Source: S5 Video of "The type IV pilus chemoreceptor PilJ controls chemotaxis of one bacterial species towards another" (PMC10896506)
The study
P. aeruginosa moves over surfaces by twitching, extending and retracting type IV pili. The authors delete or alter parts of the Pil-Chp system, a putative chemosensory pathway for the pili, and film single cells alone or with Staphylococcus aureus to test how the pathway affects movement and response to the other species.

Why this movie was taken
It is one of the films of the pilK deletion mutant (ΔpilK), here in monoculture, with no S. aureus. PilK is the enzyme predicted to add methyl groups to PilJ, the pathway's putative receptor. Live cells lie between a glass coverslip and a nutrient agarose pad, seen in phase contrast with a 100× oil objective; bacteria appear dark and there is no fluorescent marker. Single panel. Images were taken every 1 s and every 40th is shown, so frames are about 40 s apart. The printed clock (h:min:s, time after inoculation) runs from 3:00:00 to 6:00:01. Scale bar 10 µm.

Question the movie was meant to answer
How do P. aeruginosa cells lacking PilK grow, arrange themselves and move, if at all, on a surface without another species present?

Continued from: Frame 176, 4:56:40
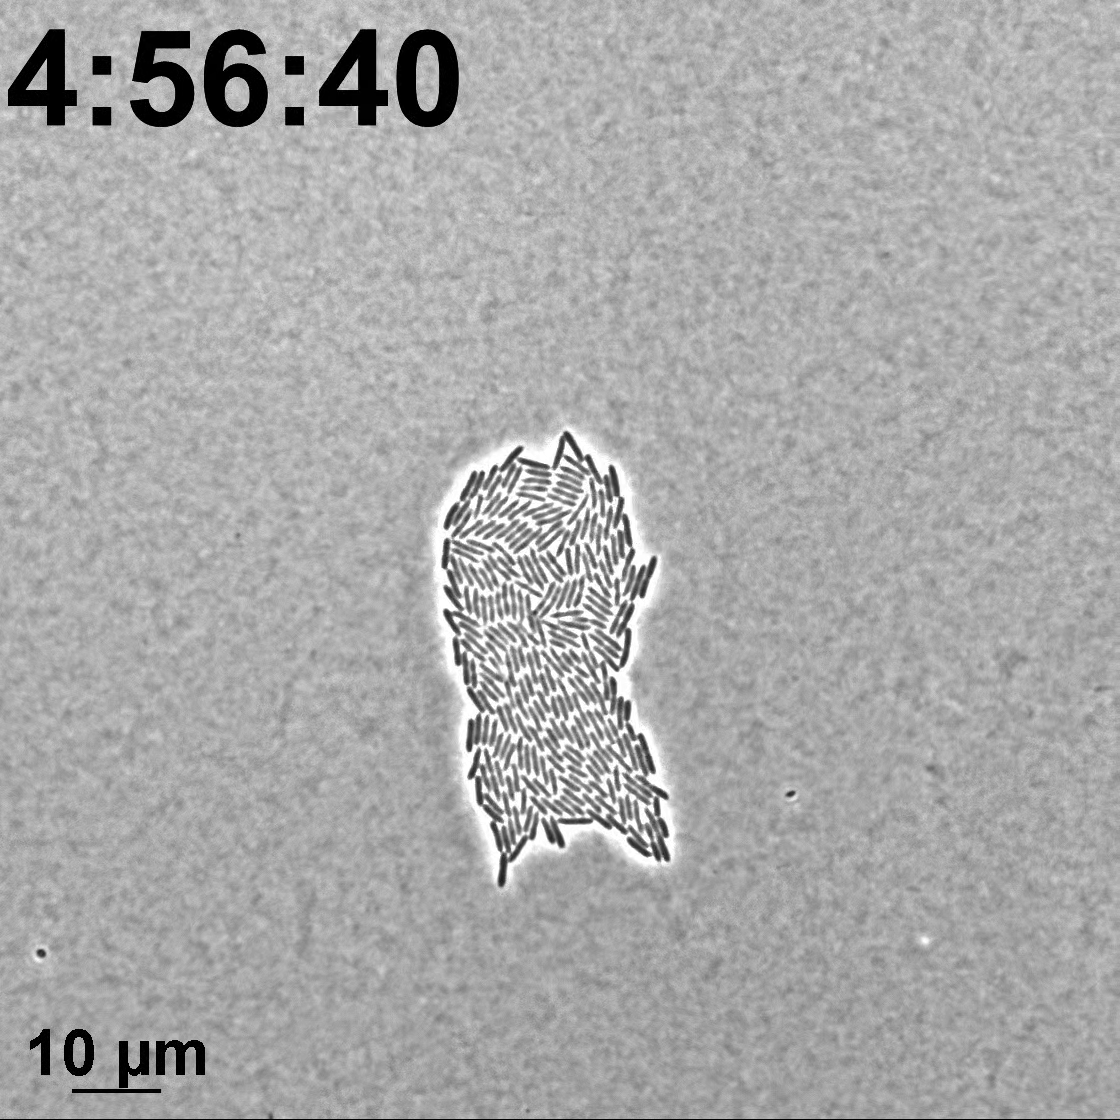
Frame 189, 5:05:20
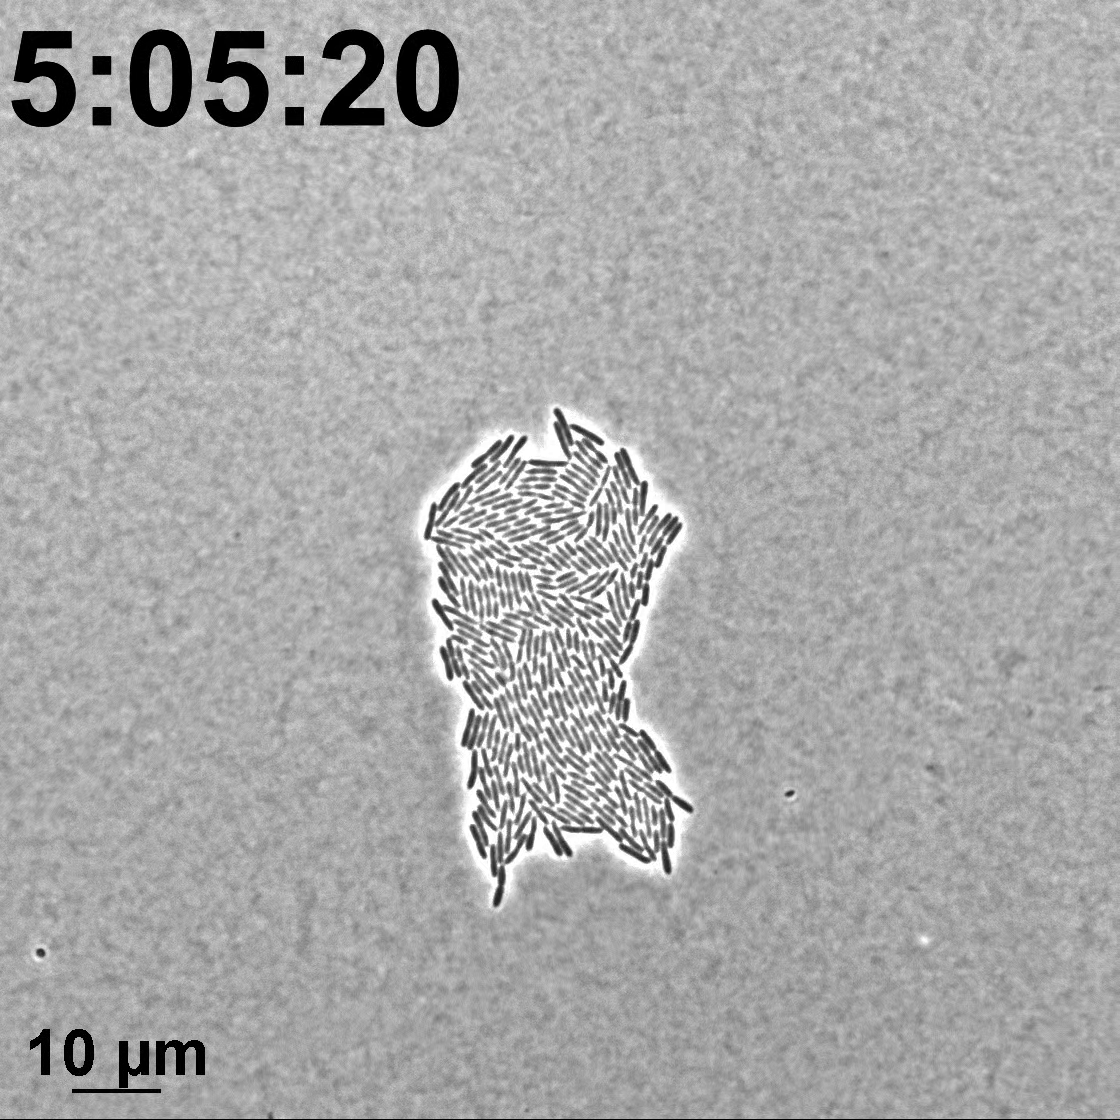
The ΔpilK raft keeps expanding, but one flank now shows the strongest sign so far of cells sliding independently of their neighbours. After little movement until 4:58:00, the rods of the jutting bundle shoot about 4 µm outward by 4:59:20, ending as a spur joined to the raft near its inner pole. That averages at least 0.05 µm/s, too fast for these cells' own elongation. Pilus retraction fits better than before, though compressed cells behind the rods could also have squeezed them out.

The spur then stalls. From 5:01:20 to 5:05:20, neighbouring rods slide up beside it until their outer poles are nearly flush, forming a fan. Side-to-side adhesion, capillary forces or pilus pulls probably keep them together.

Elsewhere growth still explains the slower changes: the raft lengthens from about 50 to 55 µm, the lower tip gains roughly 2 µm, and the peak rods at the upper end swing apart from the adjoining edge, opening a notch. Still no cell separates.

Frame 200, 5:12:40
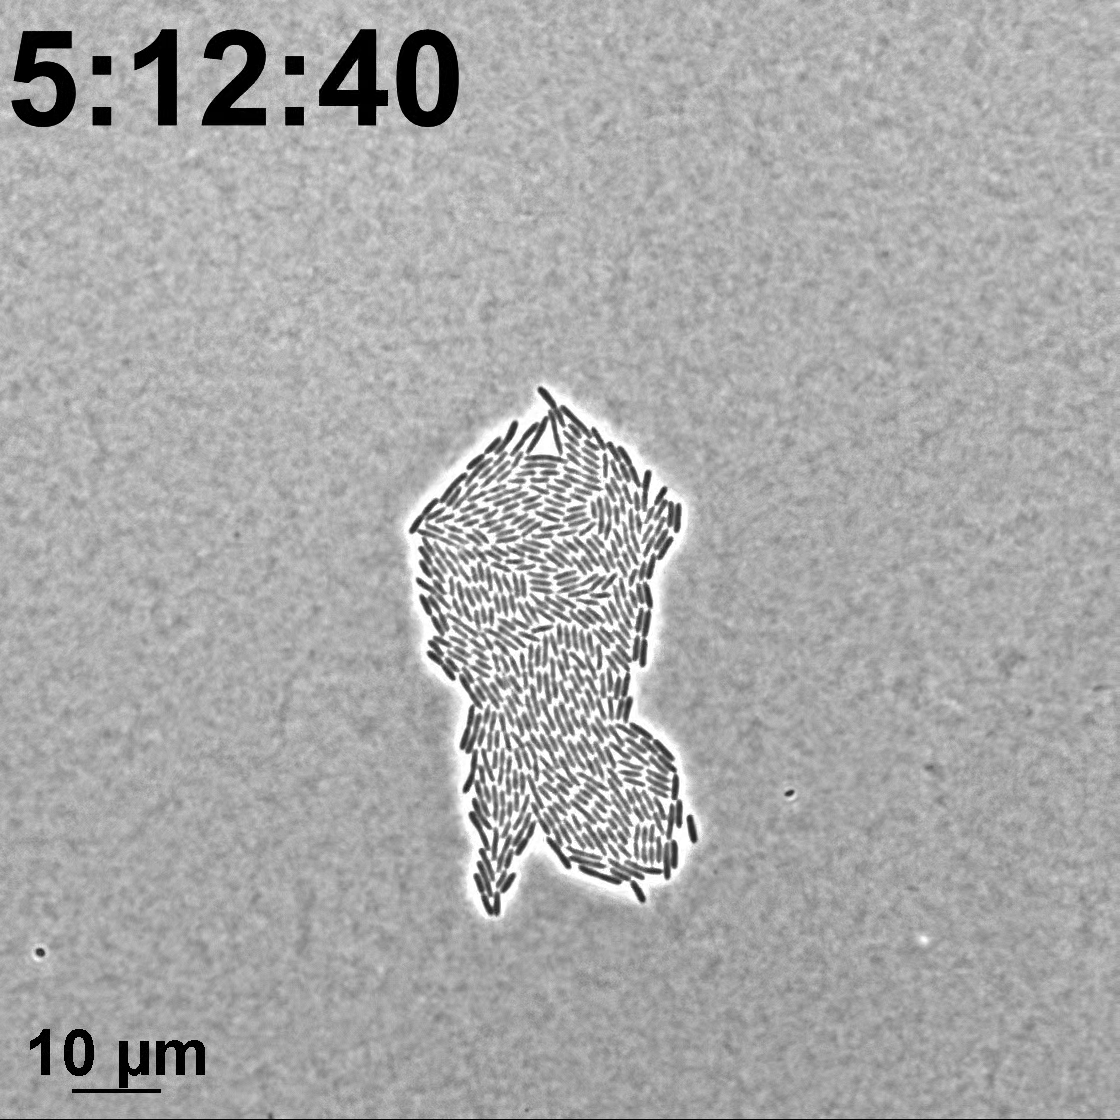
One ΔpilK cell has now apparently left the raft, the first separation seen here and the clearest hint yet of pilus-driven movement. The rod jutting from the lower flank holds its place until 5:10:40; one frame later, at 5:11:20, a rod, most likely the same one, lies about 3 µm away, turned nearly parallel to the edge. It moved at an average of at least 0.07 µm per second, then barely at all, about 1 µm from the raft. Growth pressure might lever a cell loose, but pushing needs contact, so a gap fits brief pilus retraction better; a division or shift in the thin film could also have helped. One short jump is not sustained twitching.

Elsewhere, edge rods rearrange collectively. From 5:06:40 to 5:09:20 the lower lobe bulges into its notch and rods settle along its rim, probably under pressure from growth behind. Cells slide beside the formerly lone rod at the lower tip, and rods at the upper end lean together over their notch, enclosing a small gap. Adhesion, capillarity or pili could draw them together.

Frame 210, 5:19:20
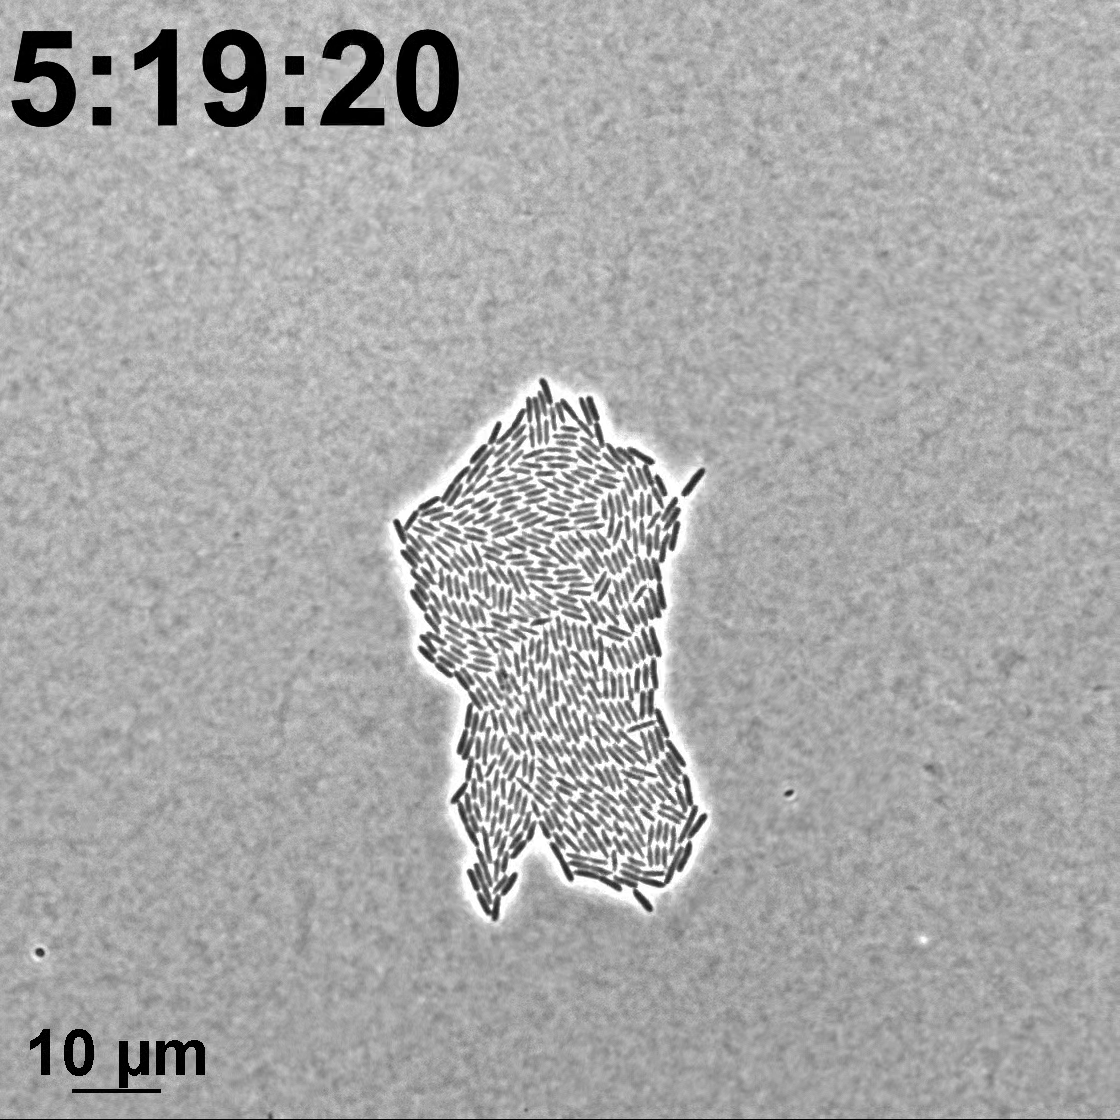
The ΔpilK raft takes back its one apparent stray while another edge cell starts to come free, so separation still looks brief and local. The lower lobe's rim advances roughly 1.5-2 µm, enough to bring growing neighbours up against what is probably the detached rod. The cell need not have pulled itself back.

The strongest hint of pilus activity is on the upper flank. A rod that juts out by 5:14:40 and then nearly stalls slides about 2.5 µm outward along its long axis between 5:18:40 and 5:19:20. Now it barely touches the raft, if at all. Polar pilus retraction suits this pole-first motion, though compressed neighbours could have ejected it.

Growth pressure probably closes the raft's gaps. Rods turn parallel and fill the upper hole between 5:16:00 and 5:17:20, while adjacent rods splay outward. The notch above the lower lobe fills mostly after 5:18:00, and the waist, which resisted widening earlier, broadens by about 3 µm.

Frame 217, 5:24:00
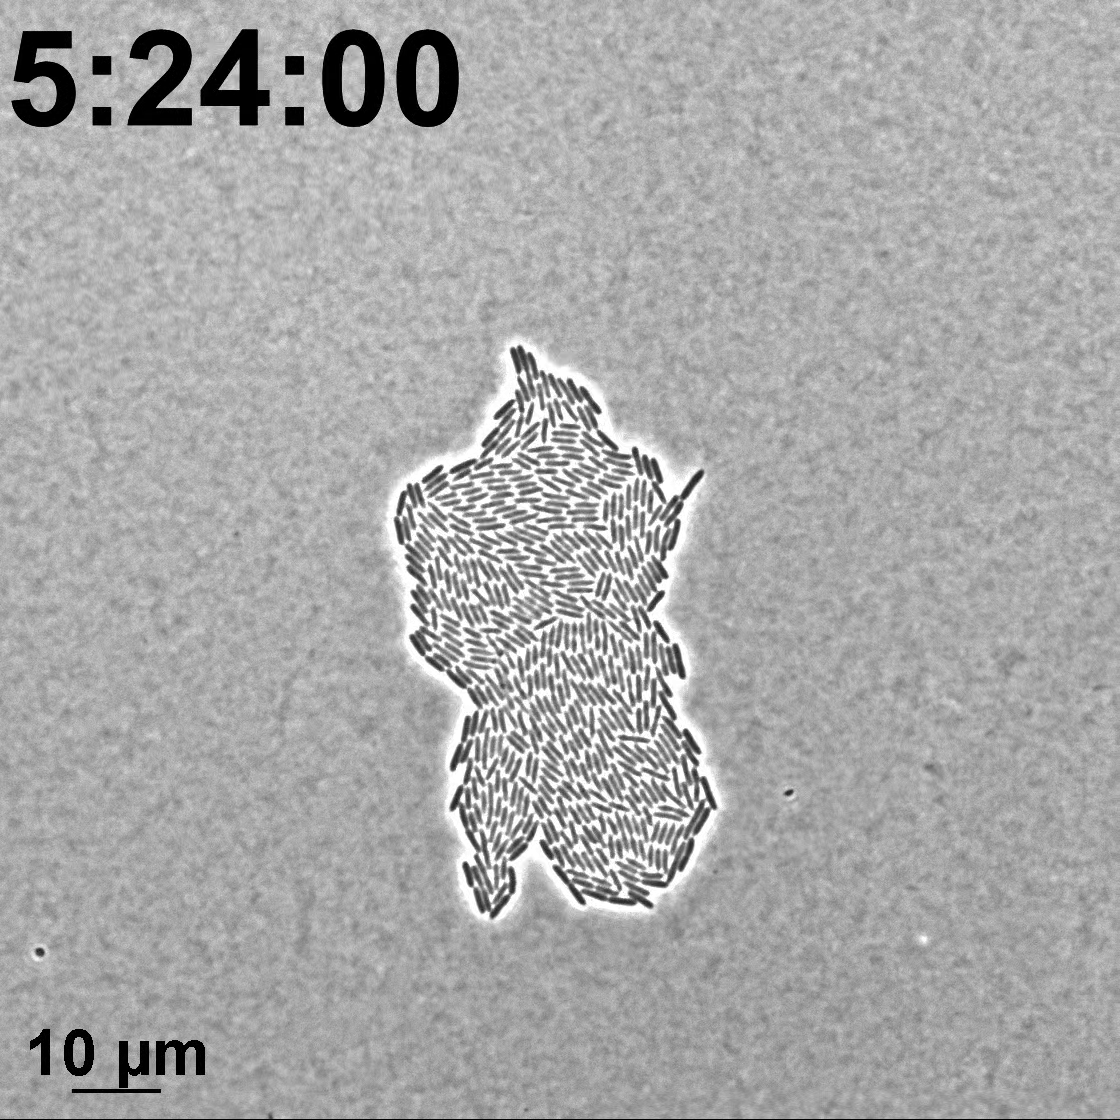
The ΔpilK raft mostly reshuffles its edge as cells grow, and the rod that had nearly freed itself on the upper flank does not move on. Its outer pole stays put while a neighbour slides up behind it by 5:20:00, closing the gap. Its earlier slide now looks like another short burst rather than the start of twitching; a brief pilus pull or squeezing from behind still fits.

The upper end surges most, reaching about 4 µm farther, nearly all after 5:21:20. Its splayed rods align into a slanted fan and fill the small notch, while the adjoining flank bends inward and rods at its shoulder turn to follow a rounder corner. Collective reorientation suits growth stress being released at the tip, though pili could help pull it.

Between 5:21:20 and 5:22:40, rods at the waist slip outward by 2–3 µm, and neighbours fill in beneath them by 5:24:00. The lower lobe's protruding rod folds against the rim, while the lower tip barely advances. No cell travels away.

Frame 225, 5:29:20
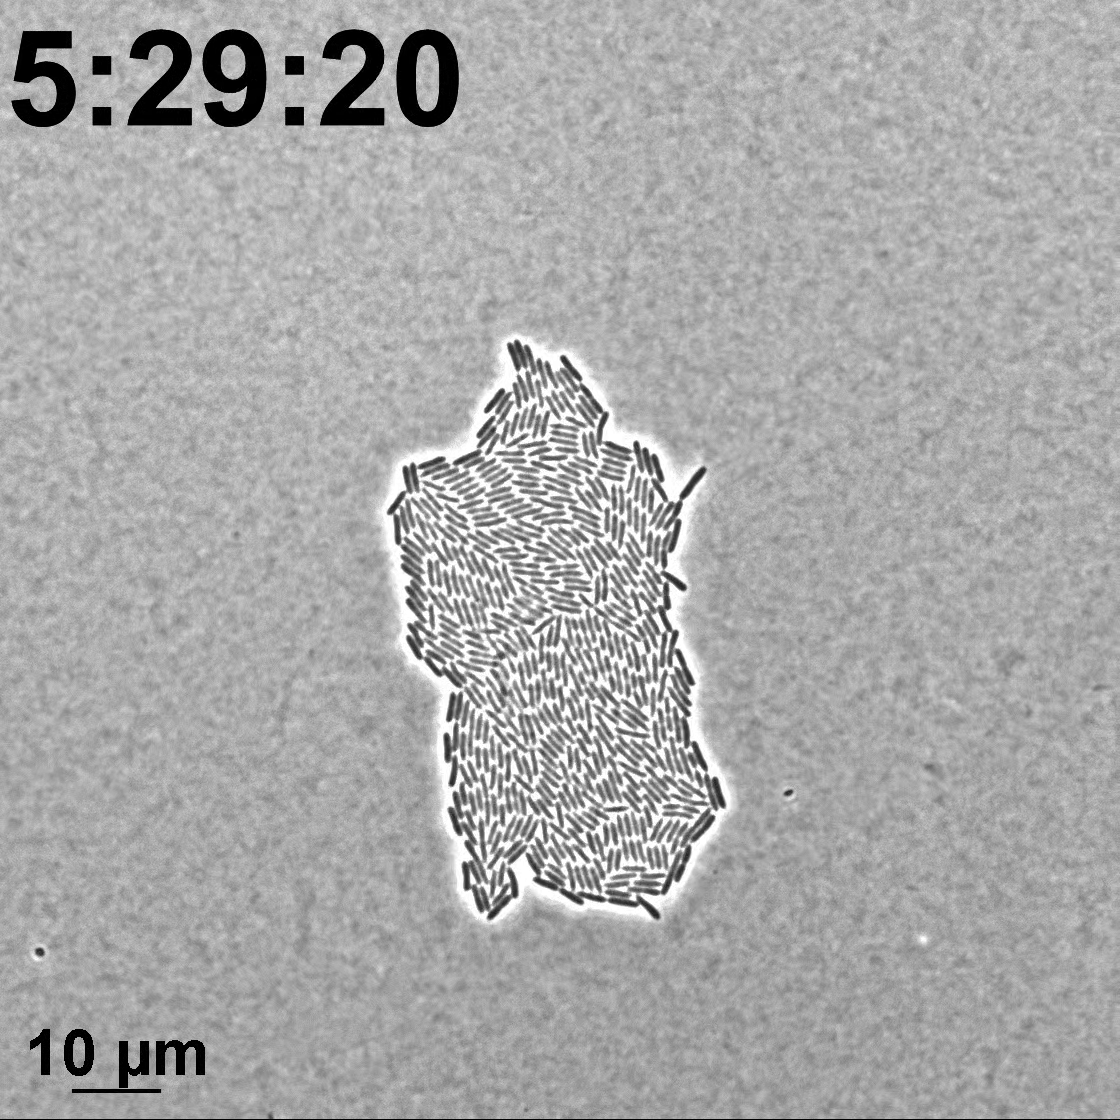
The ΔpilK raft puts this interval's growth into filling its indentations: its length stays near 64 µm while the lower body broadens from about 24 to 27 µm. Between 5:24:40 and 5:26:00, cells fill much of the notch above the lower tip and rods along the waist settle against the edge, leaving that flank nearly straight. Growing cells probably spread into these gaps because forward motion is resisted less there than at the stalled ends.

Edge rods still reorient abruptly. One pivots or slides out of the upper flank by 5:26:40 and ends almost perpendicular to it, then stops with its inner pole touching the raft. A rod at the upper end stands out at 5:24:40, then folds back by 5:26:00. Squeezing by neighbours or brief pilus pulls could each do this. The rod that nearly freed itself earlier keeps its place, in contact at most by its inner pole. Being barely attached has not led it to twitch away, so sustained single-cell motility remains unseen.

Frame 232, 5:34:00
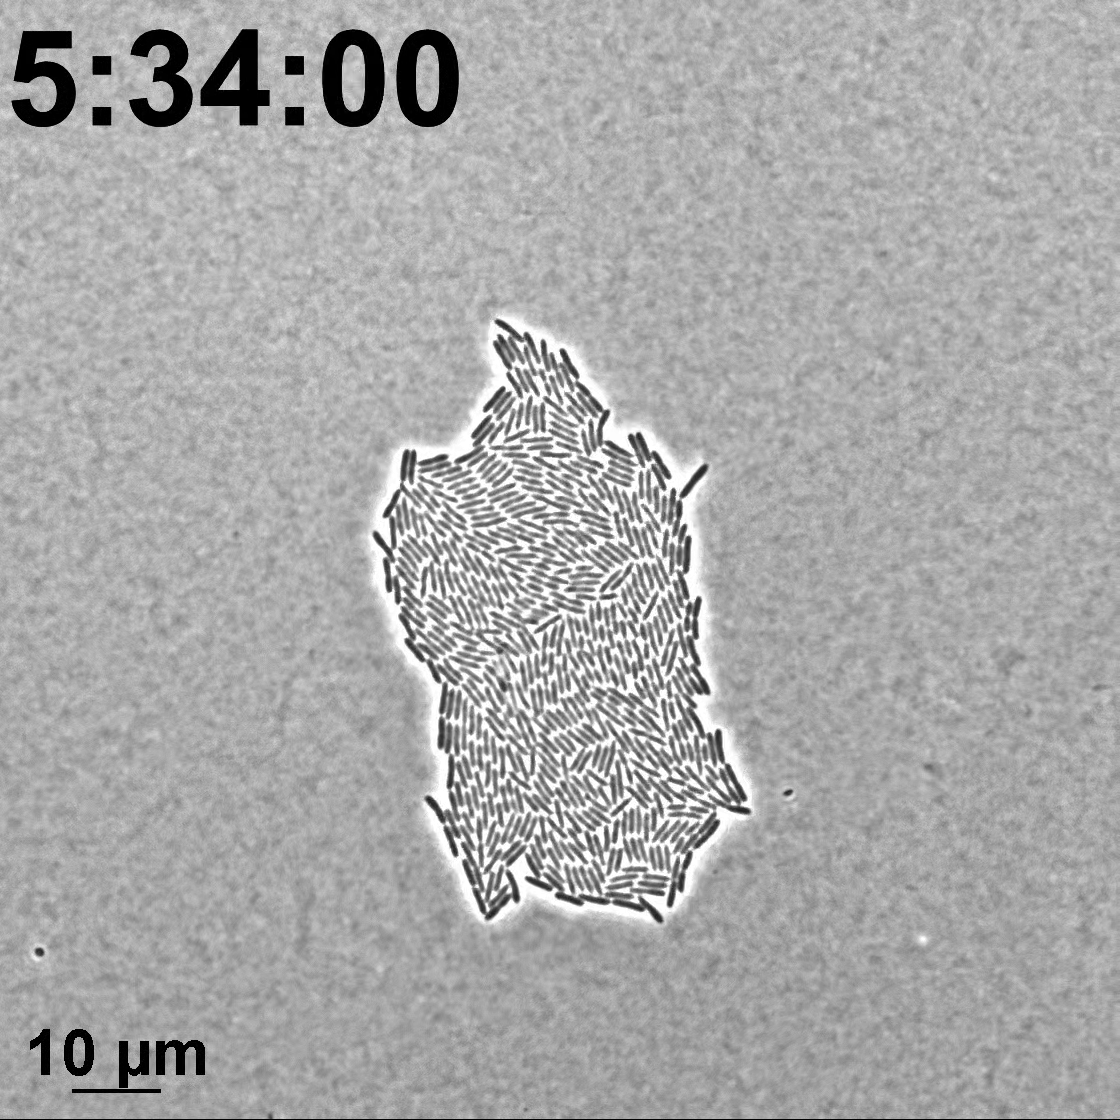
The ΔpilK raft releases growth pressure on several edges at once, in brief slips that start and stop independently. The upper body broadens by about 2 to 3 µm as flank rods bulge outward by 5:30:40 and one tilts free at its outer pole by 5:32:00. Between 5:30:40 and 5:31:20, rods at the lower lobe's outer corner converge into a point that advances about 2 µm, then slows. Cells lined up behind that corner probably push along their shared axis, although pilus pulls by the leading rods could add to it.

Protruding rods are also taken back: the near-perpendicular rod on the upper flank is folded into the edge by 5:32:00. In the last 40 seconds, a rod swings out near the lower tip and another slants across the upper end, extending it by a little over 1 µm. Deep in the crowd near the waist, a small compact dark dot persists from 5:30:40, beside a pale, blurred patch. A cell there may be partly tipped out of the plane, though an object under the cells would also fit.

The barely attached rod keeps its place while the raft's edge approaches it. Growth and local slipping continue, without sustained twitching or dispersal.

